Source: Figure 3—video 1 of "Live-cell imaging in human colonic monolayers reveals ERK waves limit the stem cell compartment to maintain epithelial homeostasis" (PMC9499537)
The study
The authors grow patient-derived human colon organoids as flat, self-organizing epithelial sheets and use live imaging to follow kinase signalling in single cells and study tissue patterning.

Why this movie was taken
It is part of the basic description of ERK activity in established monolayers; no drug treatment is stated for it. The cells are GiLA1, a polyp-derived human colon line. Four panels show the same field, left to right: H2B-iRFP670, marking nuclei (purple); ERK-KTR-mRuby2 (white), an ERK activity reporter that is mostly nuclear when ERK activity is low and mostly cytoplasmic when it is high; a caspase-3 dye marking apoptotic cells (green); and brightfield. Coloured circles that appear on the images are the authors' annotations, not cell structures. The caption gives one image every 15 min for 75 min, but the file holds about 19 distinct frames, so the time per frame is uncertain. Scale bar 100 µm.

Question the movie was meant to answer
Does ERK activity change across the monolayer over time, where, and is there any relation to the caspase-3 and brightfield signals?

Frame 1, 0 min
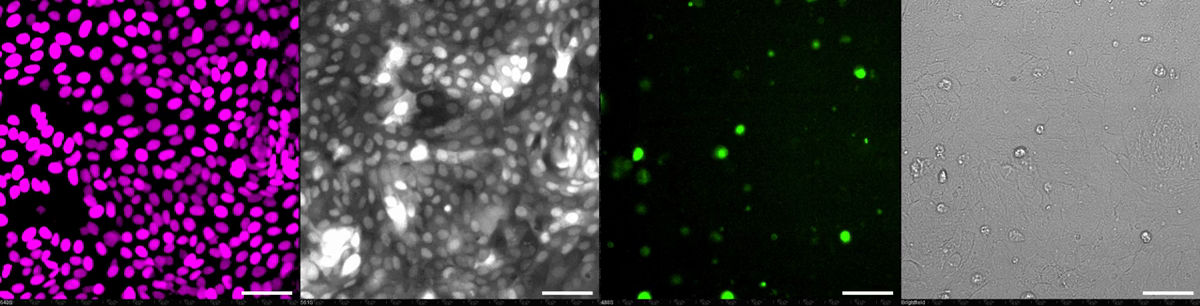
This is a flat sheet of human colon epithelial cells that organizes itself in culture. In epithelia generally, EGF-family ligands activate EGFR and then the Ras–RAF–MEK–ERK cascade, which supports proliferation, migration and survival. ERK phosphorylates the KTR and drives it out of the nucleus within minutes, so its nuclear-to-cytoplasmic ratio, rather than its brightness, reports activity in each cell. The movie asks whether that ratio changes over time, where, and whether changes are linked to dying cells. In other epithelia, apoptotic cells trigger ERK pulses in their neighbours, so that is a possibility to test here.

At the start, ERK activity appears low in most cells: their nuclei stand out brighter than the surrounding cytoplasm in the KTR channel. A few cells and clusters are far brighter throughout, probably from higher reporter expression, and near-saturation makes their ratio hard to judge. Cell death is already under way at scattered sites, where caspase-3-positive bodies match rounded, refractile cells in brightfield. One, near the middle of the field, is also a compact, intensely KTR-bright cell, consistent with a shrunken apoptotic cell leaving the sheet. The cells around it still hold KTR in their nuclei, with no evident ring of ERK activation yet.

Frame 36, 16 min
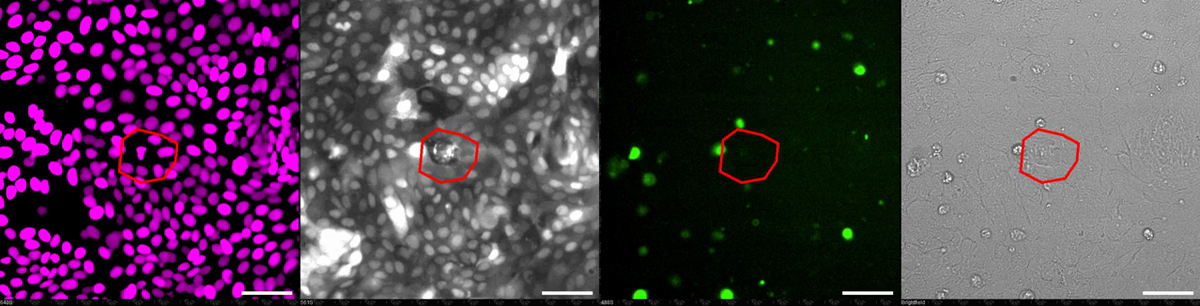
A cell beside the compact KTR-bright, caspase-3-positive one is now dying, and its first neighbours appear to be switching ERK on. By 8 min part of this cell had contracted to a compact, very bright KTR body. In the next image it has broken into bright fragments in a dark surround, with a small, irregular H2B signal and disturbed brightfield texture. This looks like apoptotic blebbing, perhaps with the start of extrusion. Its caspase-3 signal is still absent or very weak, so the dye may lag, or death may be lytic.

Within and just around the authors' outline, about 120 µm across, neighbouring nuclei have lost their KTR contrast and some look darker than their cytoplasm, as expected if ERK is exporting the reporter. Cells farther away still hold KTR in their nuclei as firmly as at the start. Probably the dying cell releases EGFR ligands or stretches its neighbours, though focus or cell shape changes could contribute. The older caspase-positive cell has had no such ring while filmed, which suggests that the signal accompanies the onset of collapse rather than lasting caspase staining; its own collapse came before the recording, so any earlier ring would have been missed.

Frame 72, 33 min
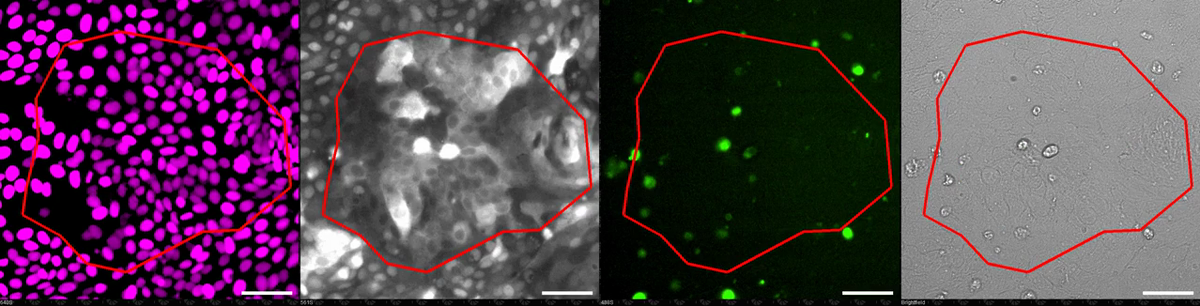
A wave of ERK activation is spreading outward from the dying cell. The zone of KTR export grew from its first neighbours to about 340 µm across by 25 min and about 500 µm by 33 min. Activation is travelling, not the cells: in the last step the front advanced about 90 µm while nuclei moved only about 5–10 µm. That small movement has a direction, though. Within about 200 µm of the death, mainly on its left and below, cells behind the front have begun to draw inward. In other epithelia, cells likewise move against an outgoing ERK wave, toward its source (PMC9573968).

The KTR-bright cluster above the site shows the front best: its nuclei were brighter than their cytoplasm until it arrived, and many are now darker. Cells beyond it still hold nuclear KTR. Near the centre, contrast is softening, perhaps as early responders begin to recover.

Meanwhile the dying cell has become a compact, refractile body that keeps a small, round H2B signal, probably its own condensed nucleus. Weak caspase-3 signal now appears on that nucleus, favouring apoptosis with a late dye signal over lytic death. The rounded shape suggests extrusion.

KTR export spread well ahead of the inward movement, so pulling on cells is unlikely to carry the signal alone. The dying cell probably releases EGFR ligands, which diffuse or are relayed when ERK-active cells shed more ligand; this movie cannot separate the two.

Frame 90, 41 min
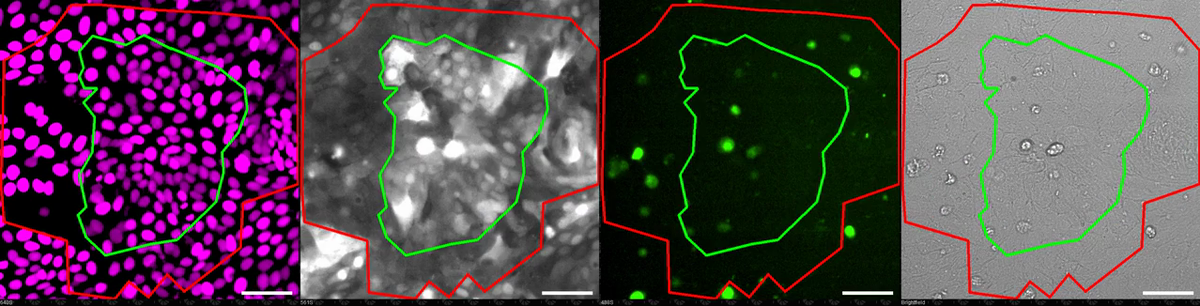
The wave is now a ring: cells at its front are switching ERK on while the first responders behind it are switching ERK off. Around the dead cells, KTR is returning to the nuclei across a zone about 340 by 440 µm. Recovery is partial: most nuclei there are again slightly brighter than their cytoplasm, but below their starting contrast; many in the KTR-bright patch above the dead cells stand out again. Meanwhile, previously contrasted nuclei toward the upper left have faded into their cytoplasm, and the front reaches the field edge on several sides, so its full size is unknown. Some cells in the lower corners, beyond the front, still hold nuclear KTR. These opposite changes at the same moment argue against a focus artefact.

Each cell therefore makes a transient pulse, confirming the recovery suspected earlier. ERK feedback on SOS and RAF, phosphatases, receptor internalization or falling ligand could end it; the movie cannot say which.

The sheet is also converging at its fastest. Cells left of and below the death moved inward by about 10 µm since the last image, those above by about 5 µm and those to the right by less. Nuclei now begin to crowd around the corpse. The inward movement itself spreads outward behind the ERK front, so ERK may be driving it.

The newly dead cell's caspase-3 signal has strengthened, further supporting apoptosis with a late dye signal. Its body persists while nearby ERK falls, so the trigger seems brief.

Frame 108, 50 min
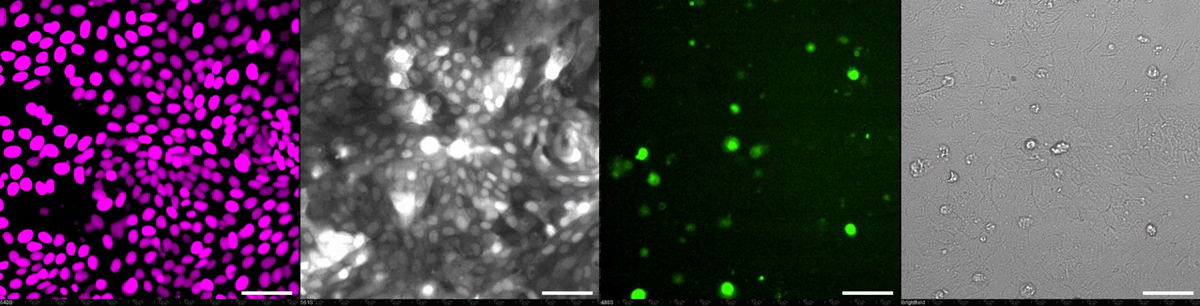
ERK is switching off across most of the area the wave crossed, so the sheet is returning to its low-ERK state, broadly from the inside out. KTR has re-entered nuclei well beyond the earlier recovery zone. In the KTR-bright patch up and to the right of the dead cells, individual nuclei now stand out where nucleus and cytoplasm had blended, and cells around the whorled structure show the same change. H2B signal does not rise to match, which favours reporter re-import over a focus change. Toward the upper edge and the left, some nuclei remain flat or darker than their cytoplasm, probably the last responders.

Because ERK shuts off roughly in the order it switched on, each cell probably runs a self-limiting pulse. The dead cells persist, the newer one more ragged in brightfield and more strongly caspase-3-positive, yet no second wave starts around them. This again points to a brief trigger at death.

The sheet keeps drawing in while ERK falls. Cells to the left and below moved another 7–8 µm or so toward the site, and the movement now reaches cells 200–300 µm away, while the innermost nuclei are packed more tightly. Movement thus outlasts the ERK pulse near the centre.

If images are really 15 min apart, the pulse lasts nearly twice as long as these labels imply.

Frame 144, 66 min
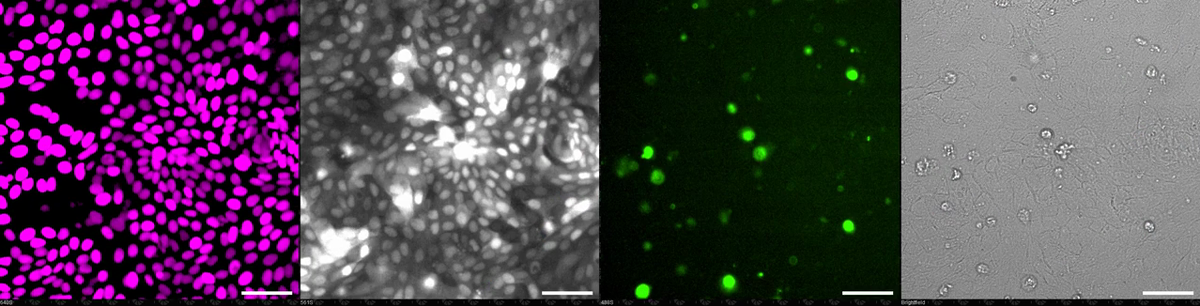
The sheet has completed its ERK pulse and is back in a low-ERK state, but not in its earlier arrangement. The last responders, toward the upper edge and the left, have now re-imported KTR, so nuclei stand out from their cytoplasm across nearly the whole field, most sharply in the KTR-bright clusters around the dead cells. H2B brightness is steady, so this is re-import rather than a focus change.

The epithelium has closed in on the death site. Nuclei below it are elongated and point toward it like spokes, and more nuclei now lie within 120 µm of the corpse than when the wave was spreading. Convergence is slowing: nearby cells have almost stopped, while those 200–300 µm out still crept inward by about 7 µm in this interval. Such movement probably closes the space left by the lost cell.

The newer dead cell has broken into a cluster of refractile fragments, and its caspase-3 signal is now strong and compact, as expected for late apoptosis. The older body shifted about 35 µm, much farther than nearby nuclei and mostly alongside the newer corpse rather than straight toward it, suggesting that it lies loosely on the sheet after extrusion.

Neither this fragmentation nor the stronger caspase-3 signal starts a new wave. Either the ligand or contact signal was spent early, or nearby cells are still refractory; without another nearby death, the movie cannot distinguish these.

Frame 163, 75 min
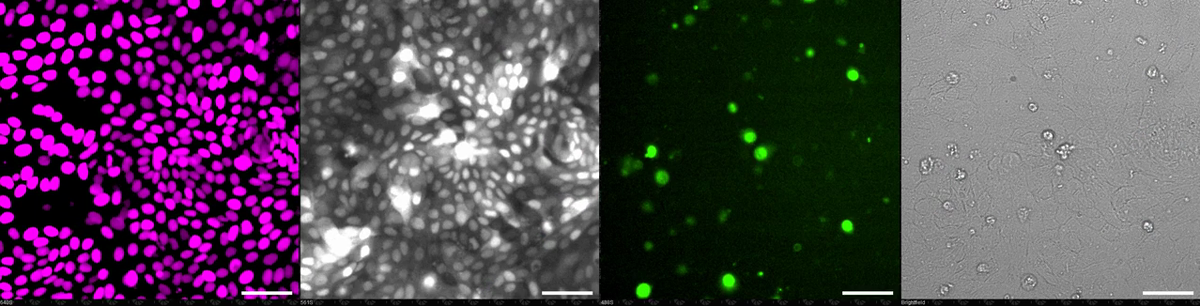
The sheet stays in its low-ERK state. Nearly all cells with readable nuclei, including those in the KTR-bright clusters and around the whorled structure, still hold KTR in the nucleus, and no new zone of export appears. The fragmented newer corpse and the older one beside it persist with strong caspase-3 signal, yet their neighbours stay quiet, as do cells near the other caspase-positive bodies. Dead cells alone are therefore not enough to keep ERK on.

Low ERK does not mean a static epithelium: cells toward the left edge moved about 5 µm toward the death site, and corpses there up to 10 µm, while nuclei beside the site hardly moved. This difference rules out stage drift alone and looks like the tail of the convergence, still running at the periphery after the centre has settled.

Overall, the movie links one cell's collapse to one outgoing, self-terminating ERK pulse, with inward cell movement and caspase-3 signal following. Shed EGFR ligand remains a likely carrier, probably promoting neighbour survival or gap closure, but neither carrier nor function is tested here.

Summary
This human colon epithelium runs a self-limiting ERK pulse that spreads from a dying cell, and the sheet then converges on the death site. At 0 min most cells held KTR in their nuclei, so ERK was low despite scattered caspase-positive corpses. By 8 min one cell had contracted, and by 16 min it had fragmented while its first neighbours exported KTR. The active zone reached about 340 µm across at 25 min and 500 µm at 33 min. At 41 min it was a ring, with ERK switching on at the front and off behind it. By 66 min KTR was nuclear almost everywhere, and it stayed so at 75 min. The dead cell, apparently extruded, became caspase-positive only after the wave began.

Inward movement followed the front: it began near the site by 25–33 min, was fastest at 33–41 min, and reached cells 200–300 µm away by 41–58 min. Many cells moved 10–25 µm in all, mainly from the left and below.

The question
The movie answers it clearly for ERK change and location, but only partly for the link with death. ERK rises and falls as one outgoing wave: compare 0 min (low), 33 min (spreading), 41 min (ring) and 66–75 min (recovered). The median nuclear-to-cytoplasmic ratio went from 1.4 to about 0.9 within 120 µm of the site, then back to 1.4–1.5, with H2B steady, so the activity change is real. The wave centres on one cell's collapse, visible in brightfield and KTR at 16 min. Caspase-3 signal follows, and persistent corpses start no waves while filmed. One event cannot prove cause, but apoptotic cells trigger radial ERK waves through MMP and EGFR signalling in other epithelia (PMC11308913). The file holds ten separate images, so at 15 min each it spans about 135 min and everything runs nearly twice as slowly as labelled.

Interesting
1. The sheet converges behind the front, and nuclei form a rosette-like arrangement around the corpse by 66 min. In other epithelia, ERK waves drive cells toward the stimulus (PMC9573968). In the study's companion movies, a vehicle-treated sheet shows both a wave and convergence; with the EGFR inhibitor gefitinib, a nucleus fragments but neighbours show neither. I am confident of the convergence and fairly sure that it needs EGFR, though that rests on one movie each. Track nuclei with MEK or myosin inhibitors, and add traction-force imaging, to separate migration from contraction.

2. The recovered zone at 41 min lies off-centre, reaching less far to the left of the death site, and left-side cells still lag at 50 min. They also activated later: at 25 min the left was still low while part of the right had already exported KTR. Late arrival may therefore explain the lag without a longer pulse. Confidence is low, since few nuclei are readable there. Quantify single-cell pulse lengths, then stain for differentiation markers.

3. The older corpse sits beside the new death. One death may have predisposed the next, or this may be chance; confidence is low. Test spatial clustering across many deaths, and ablate single cells to see whether nearby death rates change.

